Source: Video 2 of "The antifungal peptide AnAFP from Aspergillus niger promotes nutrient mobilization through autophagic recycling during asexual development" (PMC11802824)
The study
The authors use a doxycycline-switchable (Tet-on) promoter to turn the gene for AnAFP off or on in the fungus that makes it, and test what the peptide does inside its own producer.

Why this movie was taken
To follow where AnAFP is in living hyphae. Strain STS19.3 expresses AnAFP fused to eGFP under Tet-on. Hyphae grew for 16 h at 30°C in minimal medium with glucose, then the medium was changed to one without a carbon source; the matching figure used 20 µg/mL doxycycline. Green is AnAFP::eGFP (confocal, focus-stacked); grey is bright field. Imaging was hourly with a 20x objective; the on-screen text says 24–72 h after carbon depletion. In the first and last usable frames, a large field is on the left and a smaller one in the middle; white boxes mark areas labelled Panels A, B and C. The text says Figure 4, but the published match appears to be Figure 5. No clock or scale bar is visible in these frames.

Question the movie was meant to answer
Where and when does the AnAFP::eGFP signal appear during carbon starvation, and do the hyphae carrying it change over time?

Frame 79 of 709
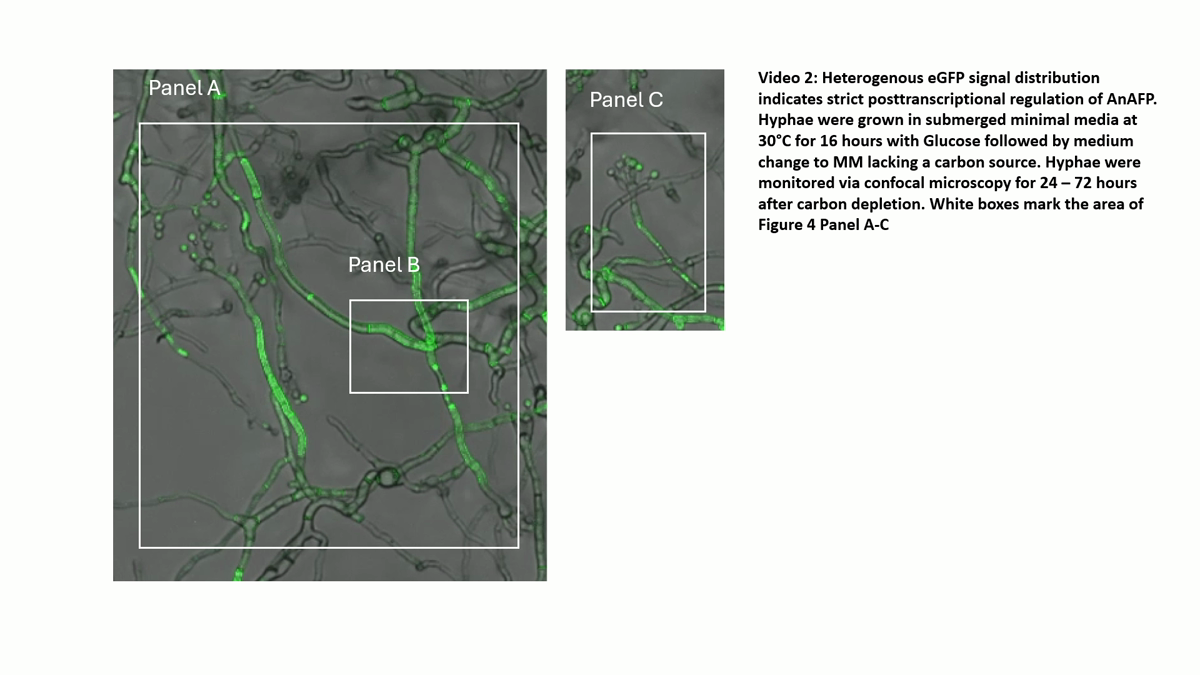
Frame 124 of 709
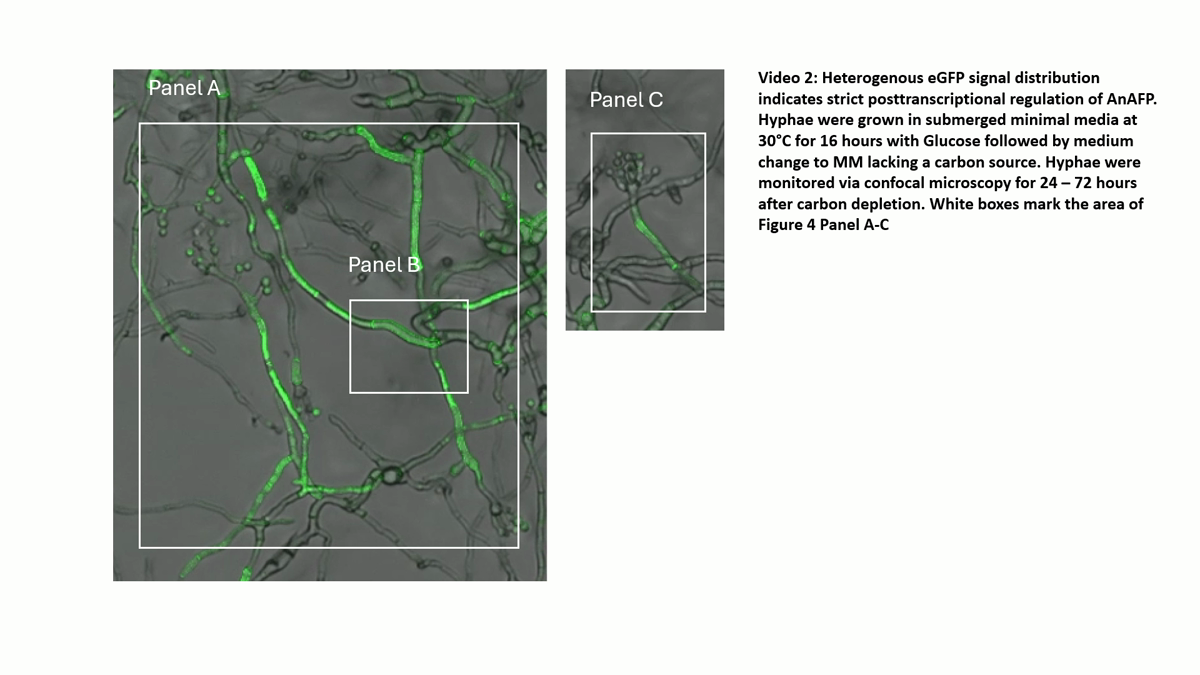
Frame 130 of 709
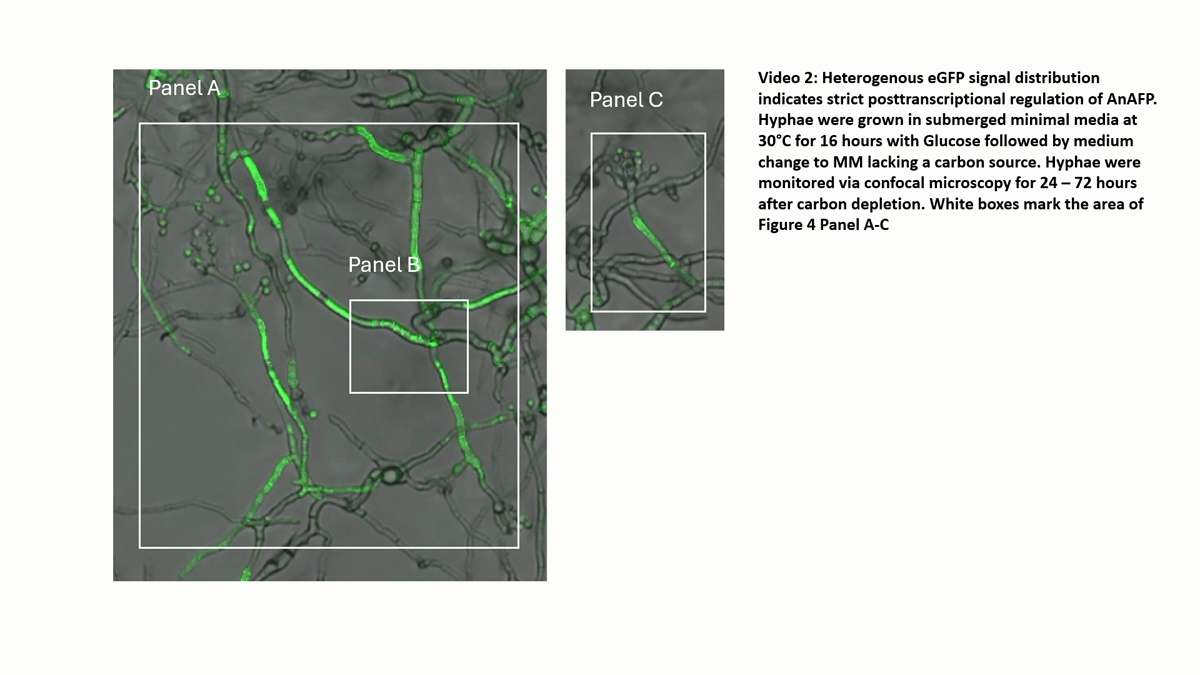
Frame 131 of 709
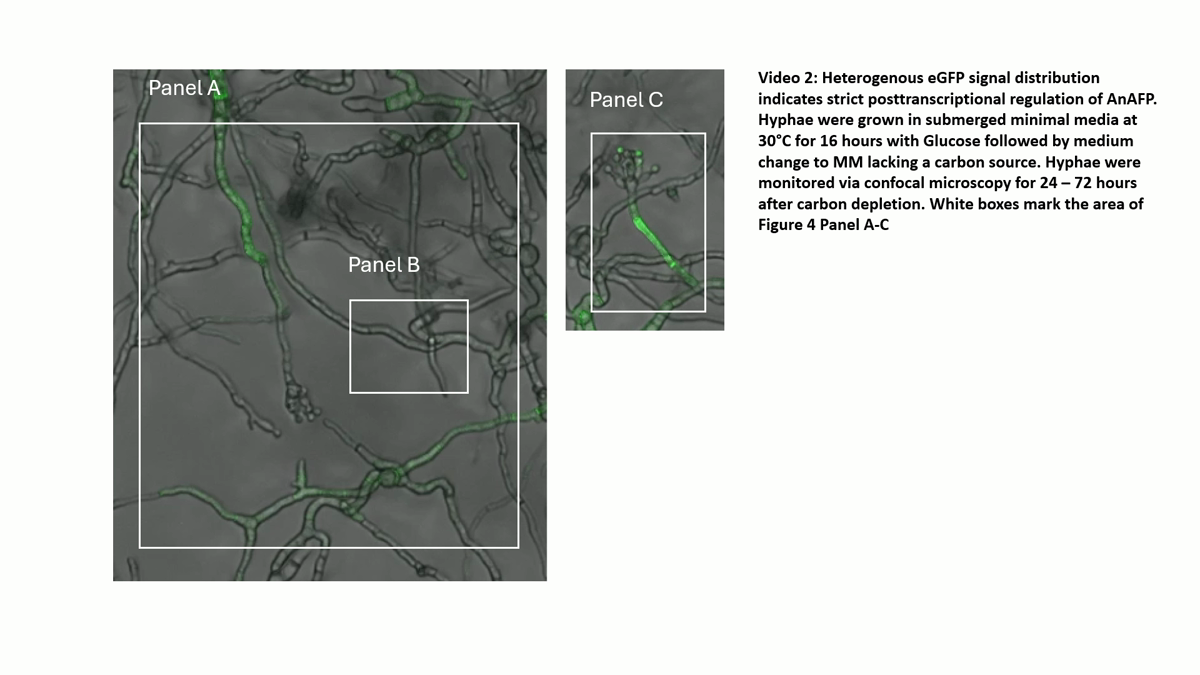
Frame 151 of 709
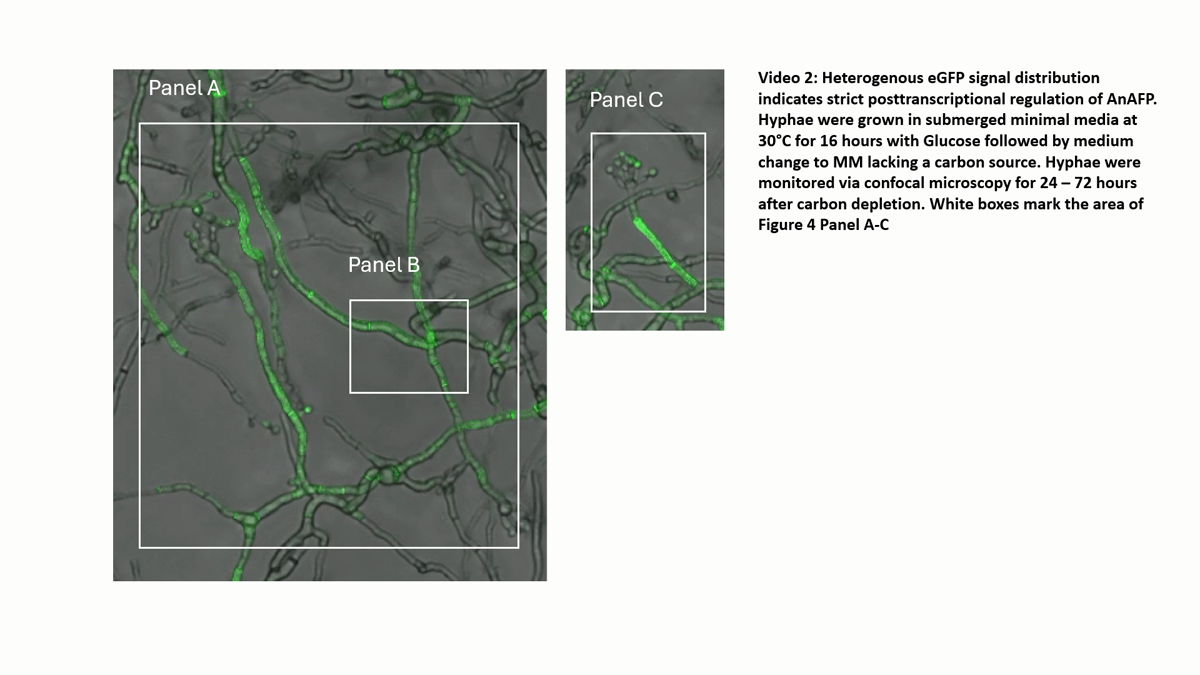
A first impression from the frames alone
Label reverses across a stalk/neck border: necks fill after the stalks behind them have lost their signal. Frames: early on, the Panel C stalk is bright up to a sharp upper border and the neck above it is pale. After the stalk thins to a thread and goes nearly dark, that same neck fills and bulges at the old border while the stalk stays a faint beaded strand. The neck beneath the original Panel A head fills between sharp ends at a similar time, with an almost empty hypha behind it. Established: Ascomycete septal pores can be plugged, and starving A. niger feeds reproductive structures with recycled material. Inference: the sub-head compartment may survive behind a closed septum and then make or import the fusion. The bulge would fit a turgid living cell pushing on a septum whose other side has lost pressure. Two separate heads behave alike, although all passes are replays of one recording.

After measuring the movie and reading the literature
Spore-head necks light up after stalks empty
In one recording of a starving mould, the short cell just under two spore heads filled with a labelled antifungal peptide after the stalk behind it had lost most of its own label; in one of the two the delay was at least six images, which argues against a simple immediate flow from stalk to neck.

What cannot be said comes first. Nothing here tests whether the septum under the spore head is closed, whether the neck cell is alive, or whether it makes or imports the peptide. Those need a septal marker, a death stain and photobleaching. The bulge, which the pressure argument rests on, is absent in the one neck measured: its width stays at 6.5-8.0 px while the stalk beside it thins.

What is seen is an ordered pair of events. As A. niger starves, some compartments fill with AnAFP::eGFP, shrink and lose it. In Panel C the stalk drops from about 42,600 to 11,400 green units in one image (frame 65 to 69). The neck above it drifts down to 2,360 at frame 89 and then climbs to 9,891 at 119. The rise clears 3 SD at frame 99 or 103 in 9 of 9 ROI and gamma settings, 7-8 images after the stalk loss. In Panel A the neck goes from 2,300 at frame 101 to 11,176 at 127, after its more weakly labelled stalk fell in steps from about 11,800 to 2,990; the neck rises one image after the last step. So filling after loss holds in 2 of 2 heads, and a clear delay in 1 of 2. Two heads whose stalks stayed bright did not fill, 0 of 2. The movie is one recording replayed; Video 1 cannot test this.

The source paper already notes 'wave-like movement' of signal to the neighbouring compartment, citing this conidiophore, and Figure 5C shows the filled neck at 36 h. By eye its 35 h and 36 h panels are 8 or more movie images apart, so the figure hides the delay. In Panel C the delay speaks against immediate hand-over. It does not exclude slow import: residual stalk loss over neck gain ranges from 0.36 to 2.51 depending on ROI and gamma, and I withdraw my earlier claim of a shortfall.

I favour, at about 50%, a separately walled compartment that accumulates its own peptide later. Plugged pores (PMC5519613) and surviving beside empty compartments (PMC3527191) are known in A. niger. A vegetative branch brightens over the same frames, so necks are not unique. 'Survives' may mean only 'later', since other compartments brighten before collapsing and the recording ends first. What remains new is small: the delay in one head, a second head and two contrasting heads.

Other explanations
1. Label or protein passes from stalk to neck, immediately or slowly (the paper's wave-like movement). About 30%. For: right order, adjacent cells, Panel A timing, signal balance in Panel C not excluding slow import. Against: Panel C neck flat or falling for at least 5 images after a roughly 31,000-unit stalk loss, so immediate hand-over fails in 1 of 2 heads.

2. Same neck protein becoming brighter (pH or vacuolar release), or display compression. About 10%. For: granular texture. No direct test.

3. Neck in its own pre-collapse bright phase, so 'survivor' may be only 'later'. Compatible with the best explanation and with rival 1: other compartments brighten, then shrink, and the recording ends first.

4. Focus change, crossing hypha or splice. Under 5%: see controls.

5. Turgid cell bulging against a dead stalk: measured in Panel C, not supported.

6. Coincidence of two independent compartment schedules: 2 of 2 against 0 of 2 is too few to exclude. It is the non-causal form of the best explanation.

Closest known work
Nearest: PMC11802824 (source, opened). Same event, in one sentence and Figure 5C, read as movement of signal. What is left as new: a 6-8 image delay in 1 of 2 heads, a second head, two contrasting heads, and unchanged neck width in the one measured.

PMC3527191 (opened): starving A. niger shows empty beside surviving and conidiating compartments; fixed samples, no labelled peptide or neck cell followed.

PMC5519613 (opened): plugged septal pores keep neighbouring A. niger compartments apart and protect them; vegetative hyphae, not stalks.

PMC6027536 (opened): AFPs proposed as cannibal toxins; almost no expression in conidiophores or conidia; no time-lapse of adjacent cells.

PMC5106034 (opened): anafp promoter active in highly vacuolated compartments and foraging hyphae under starvation.

PMC3004950 (opened): autophagy in basal cells of A. oryzae.

PMC6972715, PMC10023807 (search openings only): septal closure and heterogeneity; pore plugging under stress.

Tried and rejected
- Bulging neck: no trend in width.
- My first claim that the stalk's residual loss is too small to supply the Panel C neck: withdrawn. The ratio runs from 0.36 to 2.51 with ROI width and assumed gamma.
- A long lag in both heads: withdrawn. Panel A stalk falls in steps and its neck rises one image after the last drop.
- Head-specific filling: rejected, a vegetative branch brightens over the same frames.
- First head 3 ROI missed the hypha late on; the adaptive path gives neck about 18-23 falling to 10, top of stalk 58-65. Head 3's stalk does become beaded at about frame 97 without a neck rise, so stalk shape change alone is not followed by filling there. Head 4 uses a fixed ROI backed by the pictures.
- First width routines mis-picked walls in some frames.
- Panel A frame 77 dropped as a glitch; replays not counted.
- Ten literature searches found no outside report of delayed neck filling; the search covers titles and abstracts only.

